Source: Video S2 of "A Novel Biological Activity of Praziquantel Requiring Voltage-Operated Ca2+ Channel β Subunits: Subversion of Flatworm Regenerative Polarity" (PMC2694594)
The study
The authors work with the free-living flatworm (planarian) Dugesia japonica, an asexual clonal strain, and test how the antischistosomal drug praziquantel and voltage-operated calcium channel subunits affect regeneration. Genes are knocked down by in vivo RNAi: worms are fed bacteria expressing double-stranded RNA over several feeding and regeneration cycles.

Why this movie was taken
It is part of the description of worms after knockdown of one calcium channel β subunit, Cavβ1, without the drug being mentioned. It shows a live worm 3 days after the feeding cycles ended, which the authors call an early time point. Single panel, colour view on a dark background, probably from the stereomicroscope and colour camera used for scoring phenotypes; no fluorescent marker is described. The caption gives 100 frames at 90 ms per frame (about 9 s), but this file has 50 frames, so the interval here is uncertain. No clock or scale bar is visible in the supplied frames.

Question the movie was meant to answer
What do the body shape and behaviour of a worm look like at this time after Cavβ1 RNAi?

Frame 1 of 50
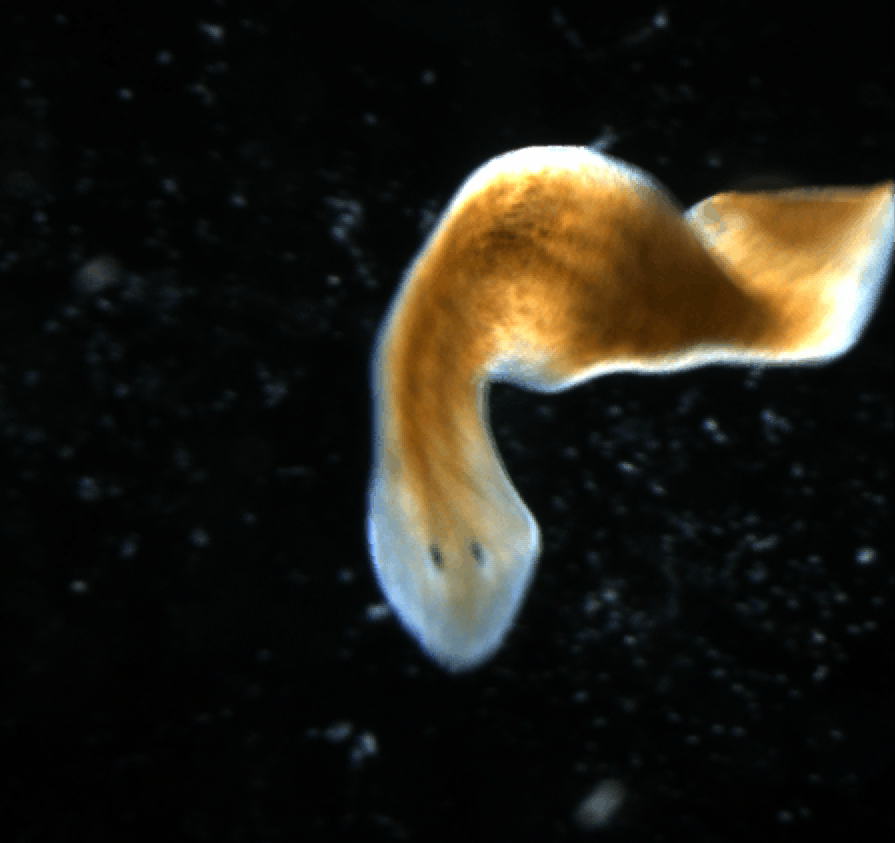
This flatworm has a single head with two eyes, each a dark cup of pigment cells shading photoreceptor neurons, above a brain that feeds paired nerve cords. The darker trunk holds body pigment and a branched gut, and the head and body margins are paler. From other work, planarians glide flat on beating ventral cilia, while the longitudinal, circular, diagonal and dorsoventral muscle fibres of the body wall steer and shape them. Calcium entering through voltage-operated channels helps trigger contraction and transmitter release; β subunits help bring the pore-forming subunit to the membrane and tune its gating. Knocking down Cavβ1 therefore tests how nerve and muscle behave when that control is altered.

The worm already departs from the flat, straight gliding form: the trunk bends sharply behind the head and the posterior body twists and folds so that its edge turns up. The head stays flat and spread, with two well-formed eyes, so anterior anatomy looks intact. The twist suggests unequal contraction between the two sides or surfaces, probably from misregulated neuromuscular calcium signalling, but a turning or disturbed worm could also bend. One frame cannot show whether this posture is held or passing, nor whether the defect lies in nerve or muscle.

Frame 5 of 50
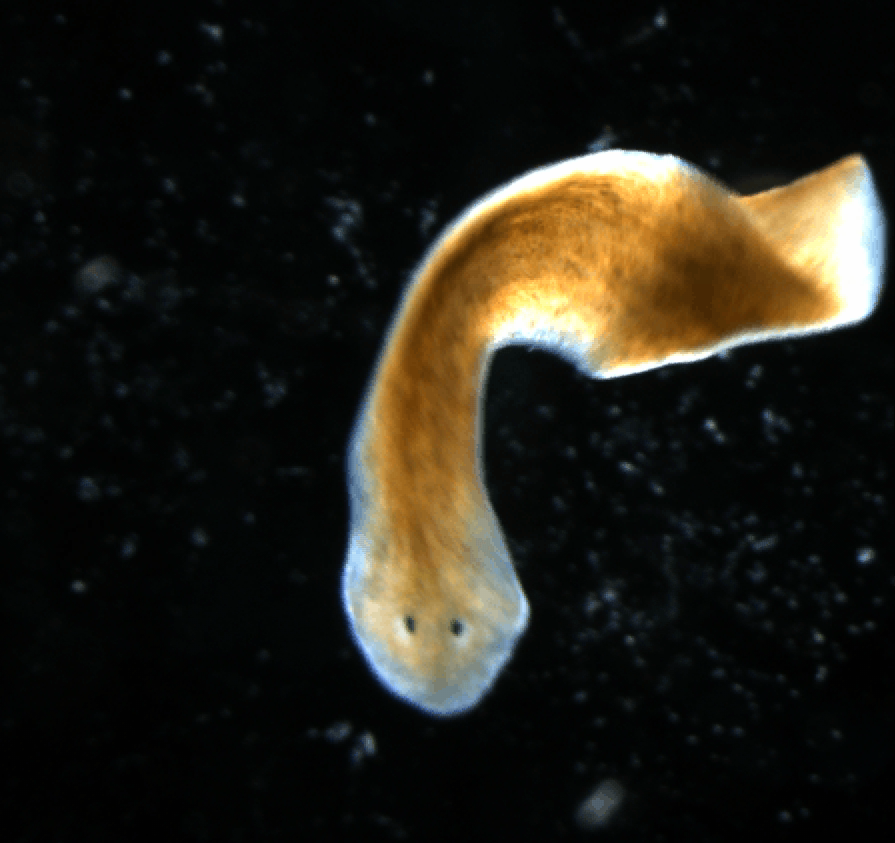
The worm is still motile and reshaping itself, but it does not release the posterior twist. The anterior body pushes forward against the dish and slows by the end, while the rear end shifts little. The bend behind the head opens into a broader arc and the straight stretch behind the eyes lengthens, so the anterior trunk is probably extending as well as unbending. That fits relaxation of longitudinal fibres on the inner side, with circular and dorsoventral fibres helping to elongate it; cilia may contribute to the advance.

The head becomes blunter, with less tissue ahead of the eyes, suggesting longitudinal contraction at its tip, although tilting would foreshorten it too. The twist moves tailward along the body and leaves less of the turned-over posterior exposed. Muscle tone there is therefore redistributed rather than locked in place, which argues against complete paralysis or rigid contracture. Without a control worm, this coordination cannot be firmly attributed to Cavβ1 loss.

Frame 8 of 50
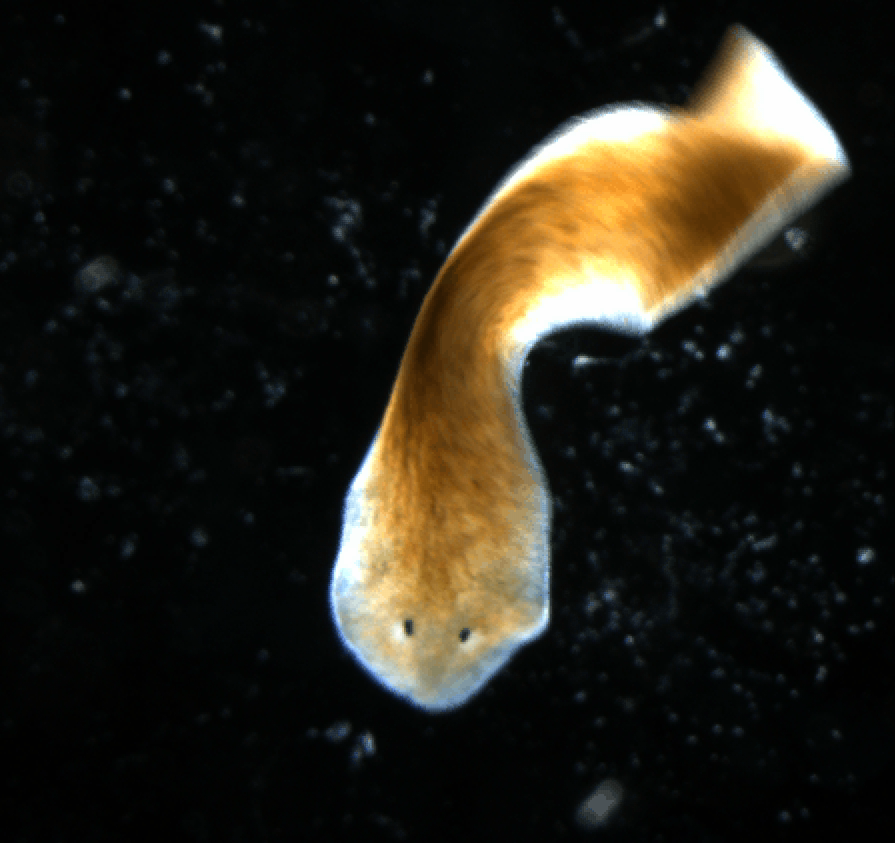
The worm now moves its posterior body while the head stays planted: the tail end swings outward, opening the bend between trunk and head. This starts slowly and then speeds up. Longitudinal fibres along the outer side of the bend are probably shortening as those on the inner side relax. The twisted tail is carried along, still turned over, and its edges lose focus, which fits a rear end lifted off the dish and moving quickly. A largely unattached tail would also gain little forward thrust from its ventral cilia.

The head and the region just behind it broaden, and the eyes move apart, so this tissue is truly widening, probably by longitudinal or dorsoventral contraction. The forward advance has stopped.

The body wall can thus drive a strong swing without undoing the twist, suggesting a persistent regional imbalance in muscle tone rather than weakness. Whether Cavβ1 loss acts through muscle or its nerve supply remains open, and an untreated worm might also writhe if disturbed.

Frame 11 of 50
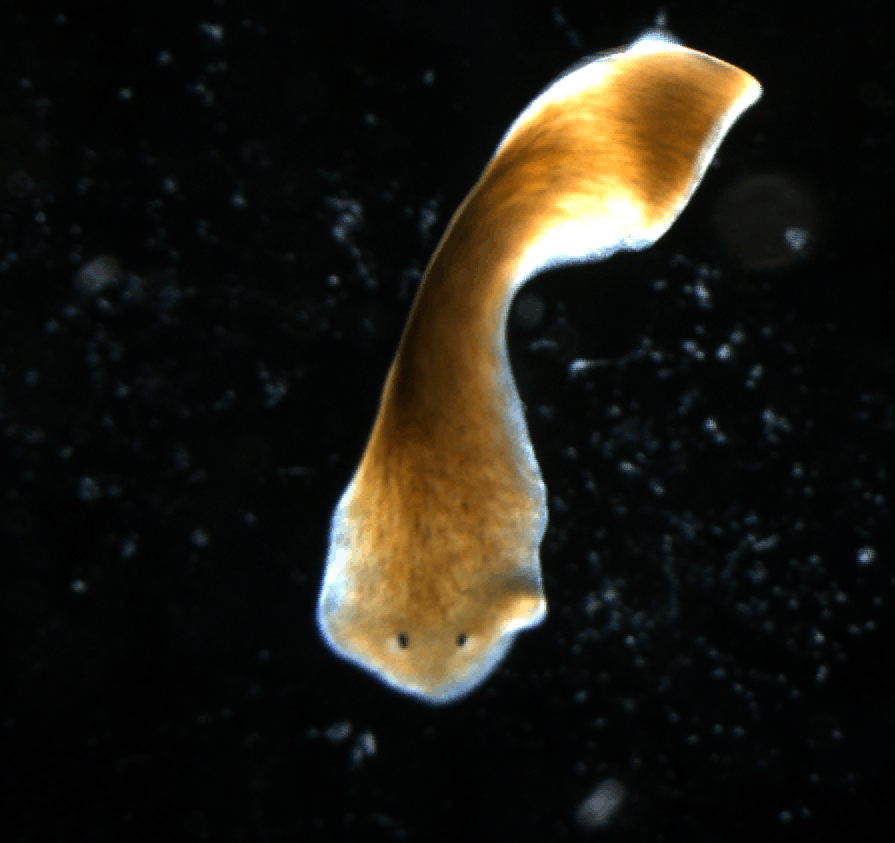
The worm's swing is running down while a new local contraction builds in the head. The tail end moves outward quickly at first, then by smaller steps until it nearly stops, and its edges sharpen, as expected from a slower rear end closer to the dish. The bend shifts further tailward and the trunk ahead of it stays narrow, probably from circular-fibre tone, although a twisted trunk seen partly edge-on would also look narrow and dark.

The turned-over tail flap shrinks to a tip behind the body. The twist may be unwinding or simply carrying the flap out of view, since the rear trunk remains rolled.

The head margin beside the eye on the concave side curls up, its fold deepening steadily, and the tissue ahead of the eyes shortens further. Dorsal longitudinal fibres there are probably shortening more than ventral ones. So uneven tone is not confined to the posterior, but planarians also lift their sensory auricles in normal turning.

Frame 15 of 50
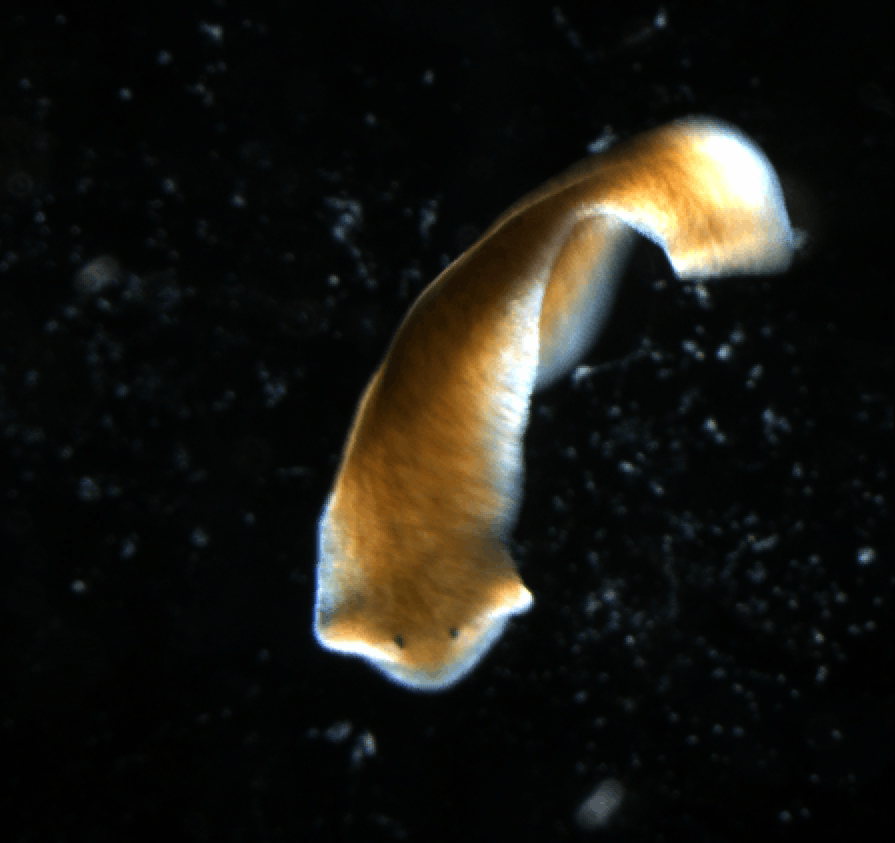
The worm now contracts along its length and tightens its twist into a coil. For the first half of the interval the trunk barely moves; then the tail sweeps quickly in toward the concave side, the body shortens end to end and the narrow mid-trunk widens. Longitudinal fibres on the concave side are probably shortening, with diagonal fibres adding the rotation. A blurred flap of body emerges beneath the trunk at the bend and grows, so the worm is rolling under itself, out of the focal plane. The earlier suggestion that the twist was unwinding therefore looks wrong.

Before this sweep, the opposite head margin also curled up, so both auricle regions are now raised. That weakens ordinary one-sided turning as the cause and suggests dorsal longitudinal tone across the head. The head stays nearly in place.

Repeated, forceful twisting without forward travel fits overactive or poorly coordinated muscle rather than weakness, though a disturbed worm could also writhe.

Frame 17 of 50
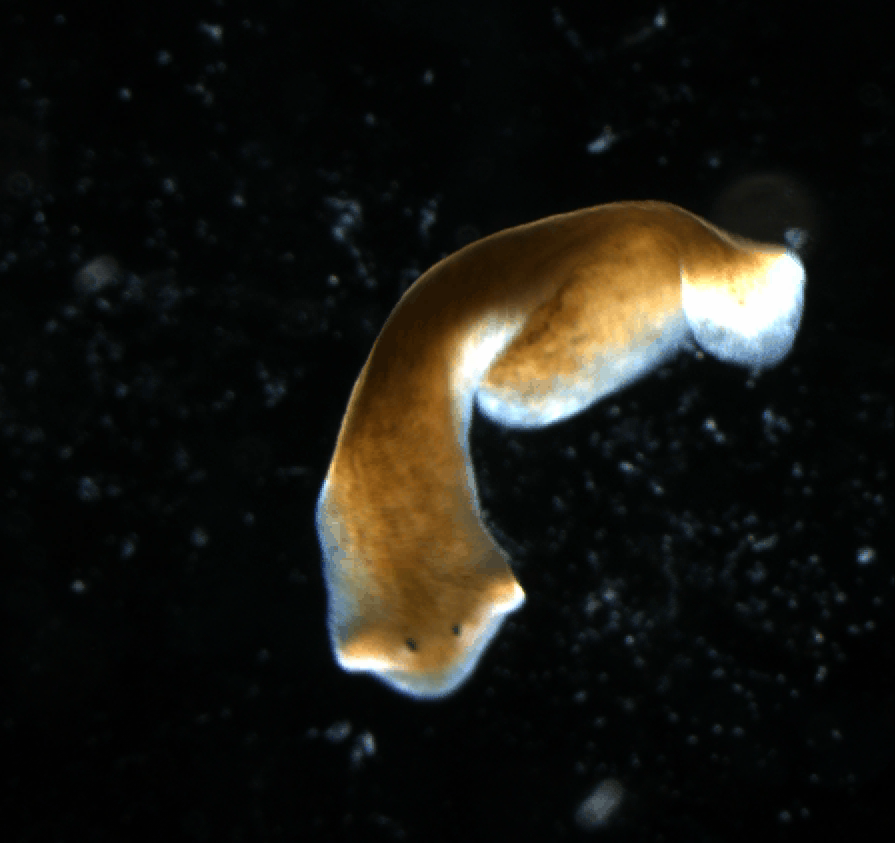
The worm tightens its coil into a corkscrew, with two turns now visible along the rear half. The outer curve of the trunk swings in mostly during the first half of the interval and then slows. Meanwhile, the flap seen under the trunk grows into a broad lobe along the concave side and sharpens, so this part is probably rolling back toward the focal plane. The short tail lobe behind it folds over separately. Longitudinal shortening on one side alone would give a flat C-shaped bend; successive turns suggest that diagonal fibres, or longitudinal fibres whose activity shifts around the body, contract together with it.

The head and the trunk behind it narrow steadily and the eyes draw closer, reversing the earlier widening. Circular fibres may be squeezing this region, or the twist may be rolling it partly edge-on. Both auricle regions stay raised, so head tone persists while the rear changes, as expected if regions of body-wall muscle are poorly coordinated. A control worm would be needed to tie this to Cavβ1.

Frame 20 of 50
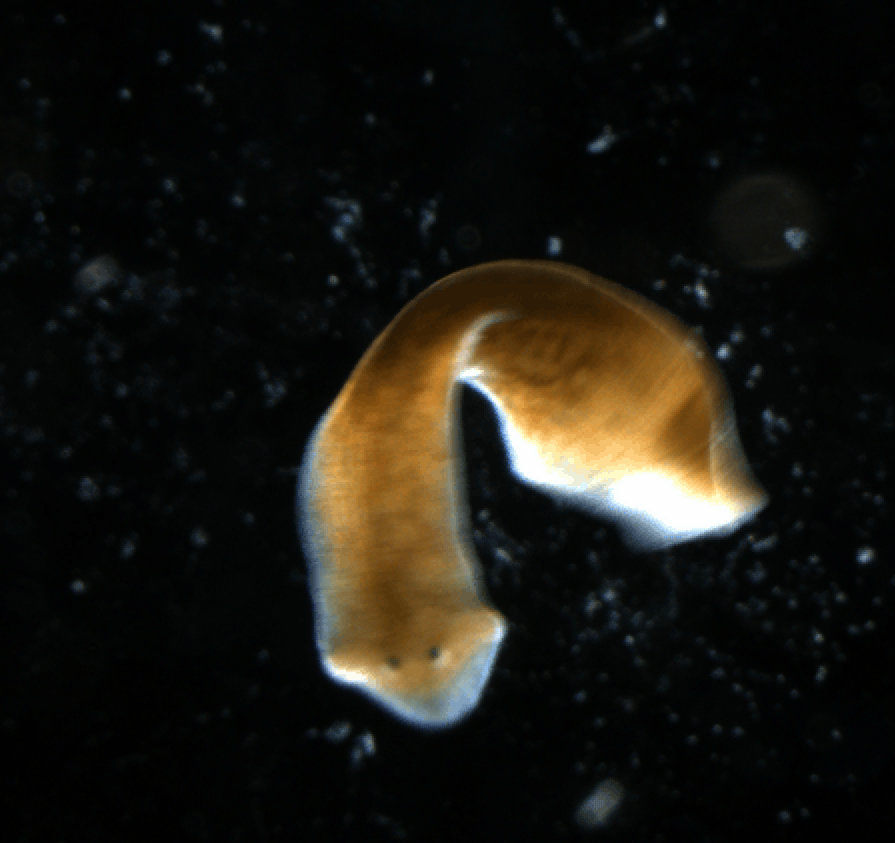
The worm trades its corkscrew for a hook: the posterior twist partly unrolls while the tail whips toward the head. The tail starts moderately, then speeds up and is still moving quickly at the end. The cleft separating the two rear lobes closes early, joining them into one broad sheet with a remaining fold near the tail. Longitudinal fibres on the concave side are probably shortening strongly as diagonal tone eases, since bending increases while torsion decreases; rolling could also change which surface faces up. The successive turns in the last note were therefore a passing state, not a fixed deformity.

The trunk behind the head straightens, and in the last step it slides with the head away from the concave side, perhaps in reaction to the tail's swing, which would mean a loose grip on the dish. The head margin on the concave side uncurls partly while the other stays raised, so head tone also changes locally. Muscle can still relax, which argues against a sustained whole-body contracture.

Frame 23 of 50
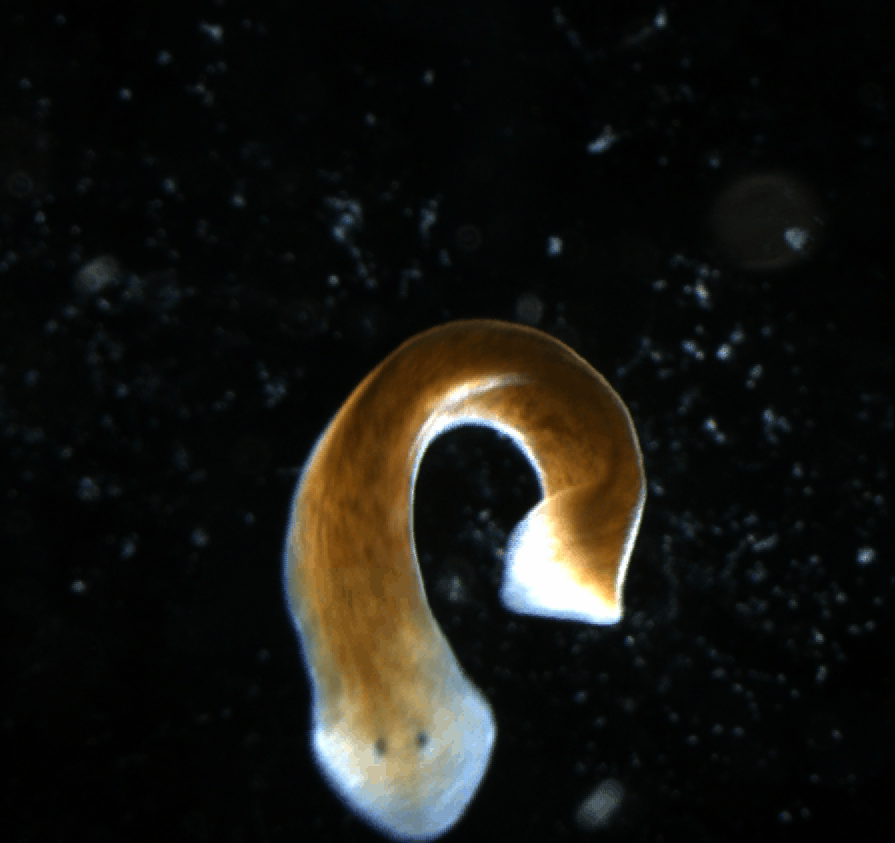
The worm resumes forward travel while still bent into a hook. The head advances at a fairly steady pace and the top of the bend follows more slowly, so the anterior trunk lengthens as the body is drawn along. Ventral cilia on the flat anterior probably supply thrust, with circular fibres helping it extend, although muscular crawling could contribute. This limits the earlier statement about twisting without forward travel to that phase.

Both auricle margins flatten and the tissue ahead of the eyes lengthens into a rounded, spread head, as expected if dorsal longitudinal tone falls there. The raised head margins were thus reversible.

The tail sweeps inward quickly, then slows. The broad rear sheet narrows into a curved band, leaving a pale flap turned over at the tail. Longitudinal tone on the concave side probably still holds the hook, with residual torsion near the tip. Anterior recovery alongside posterior twisting again suggests uneven regional control, but does not show that Cavβ1 loss causes it.

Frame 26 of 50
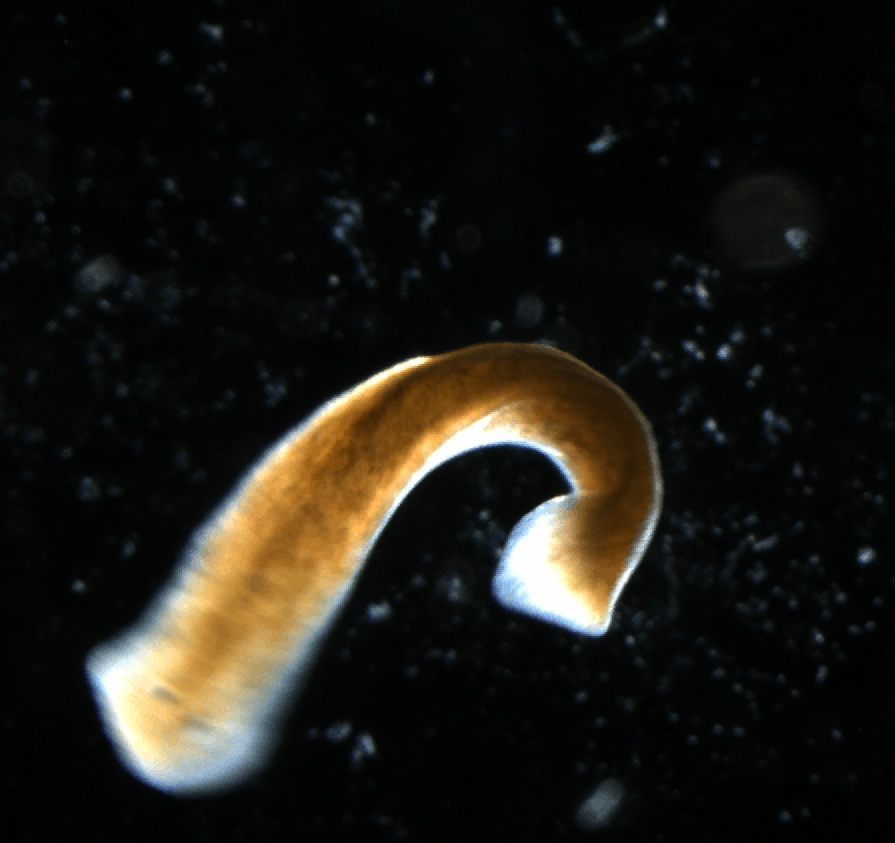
The worm stops advancing and swings its head and anterior trunk sideways, away from the tail, so the hook opens at its front limb. The swing speeds up through the first two steps and stays fast to the end, streaking the eyes across the body axis. Because this travel is sideways, muscle rather than ciliary thrust must drive most of it: longitudinal fibres on the convex side probably shorten while those on the concave side relax. The front can have only a loose hold on the dish, but motion blur hides whether it lifts.

The tail keeps its turned-over flap and moves little, so the rear bend acts as a pivot, with torsion still held there. Forward travel was therefore brief. Since the tail is almost still, recoil from a tail sweep cannot explain this swing; the anterior trunk is bending actively. Front and rear muscle again behave independently, though head swinging also occurs in normal planarians.

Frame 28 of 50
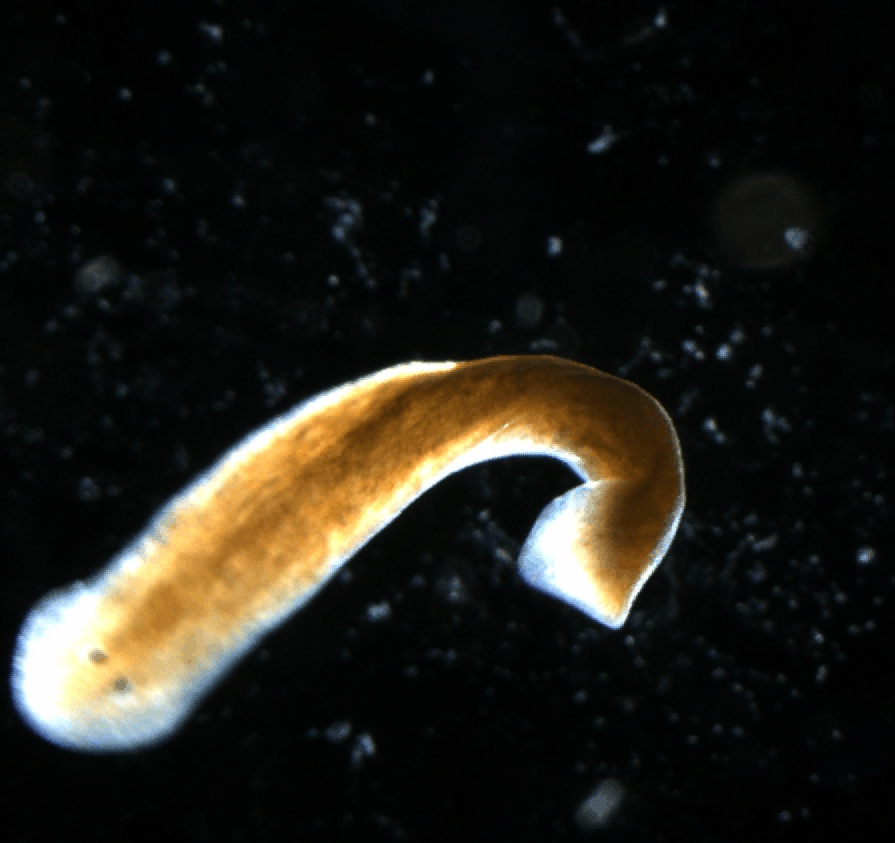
The worm carries its head swing further outward but is now braking it, and the hook keeps opening. The head is still moving sideways at the end, in smaller steps, and the eyes sharpen into discrete spots. The outer margin of the anterior trunk shows fine transverse puckers while the opposite margin is drawn smooth and taut, which supports the earlier idea that longitudinal fibres on the convex side are shortening as the concave side relaxes and lengthens. The auricle corner that jutted out on the leading side rounds off, leaving a broad, spread head; some of its earlier angularity was probably motion blur.

The rear bend, which stayed nearly still as a pivot while the swing built up, now slides the opposite way from the head, by about a third of the distance the head covers, and carries the tail with it. Straightening probably pushes a weakly attached rear outward. The turned-over tail flap travels almost unchanged, so torsion persists there while the front unbends, again without showing that Cavβ1 loss is the cause.

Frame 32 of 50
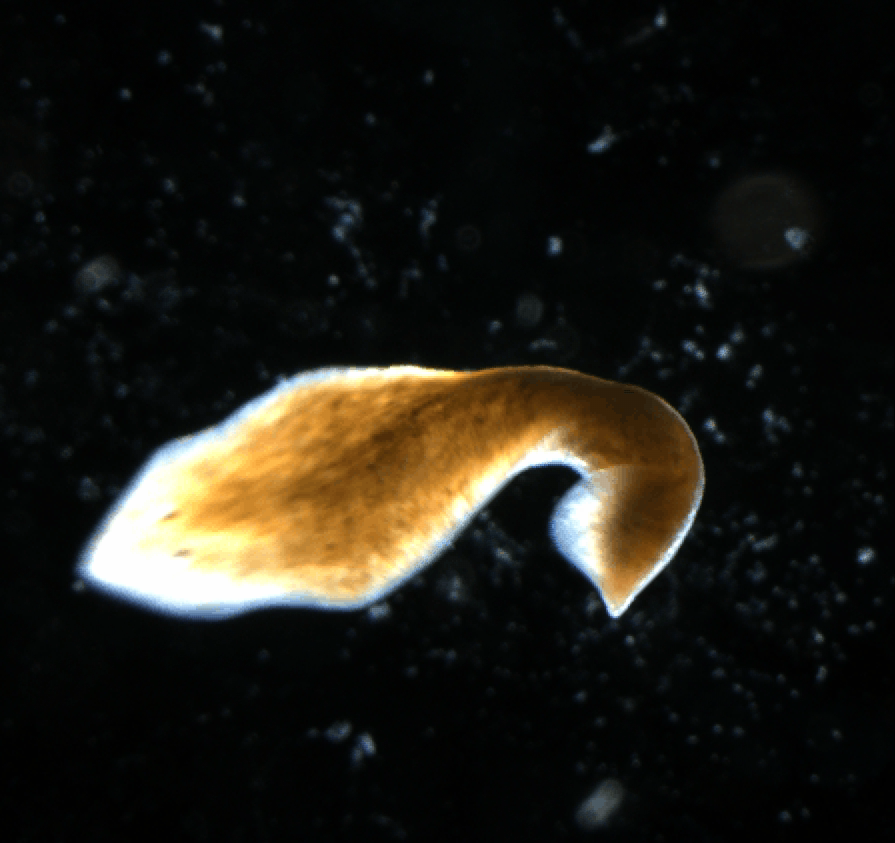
The worm stops reaching outward and pulls its front end back: the anterior trunk shortens and broadens strongly. The braking in the last note was brief, because the head keeps creeping outward, then swings quickly away from the tail side before retracting toward the trunk. Both margins behind the head bulge, so longitudinal fibres on both sides are probably shortening together. Since body tissue keeps nearly constant volume, shortening must widen or thicken it; dorsoventral fibres may help flatten it, and a change in roll may exaggerate the width.

The rounded head becomes a pointed wedge while the eyes stay about equally far apart, so the taper lies ahead of them, probably from local contraction or from margins folding under. Motion and tilt could both contribute to the eyes' slit-like look.

The rear hook tightens slightly and shifts backward, showing less of the turned-over flap, but torsion persists. One-sided bending thus gives way to bilateral anterior contraction, which also occurs when normal planarians are disturbed.

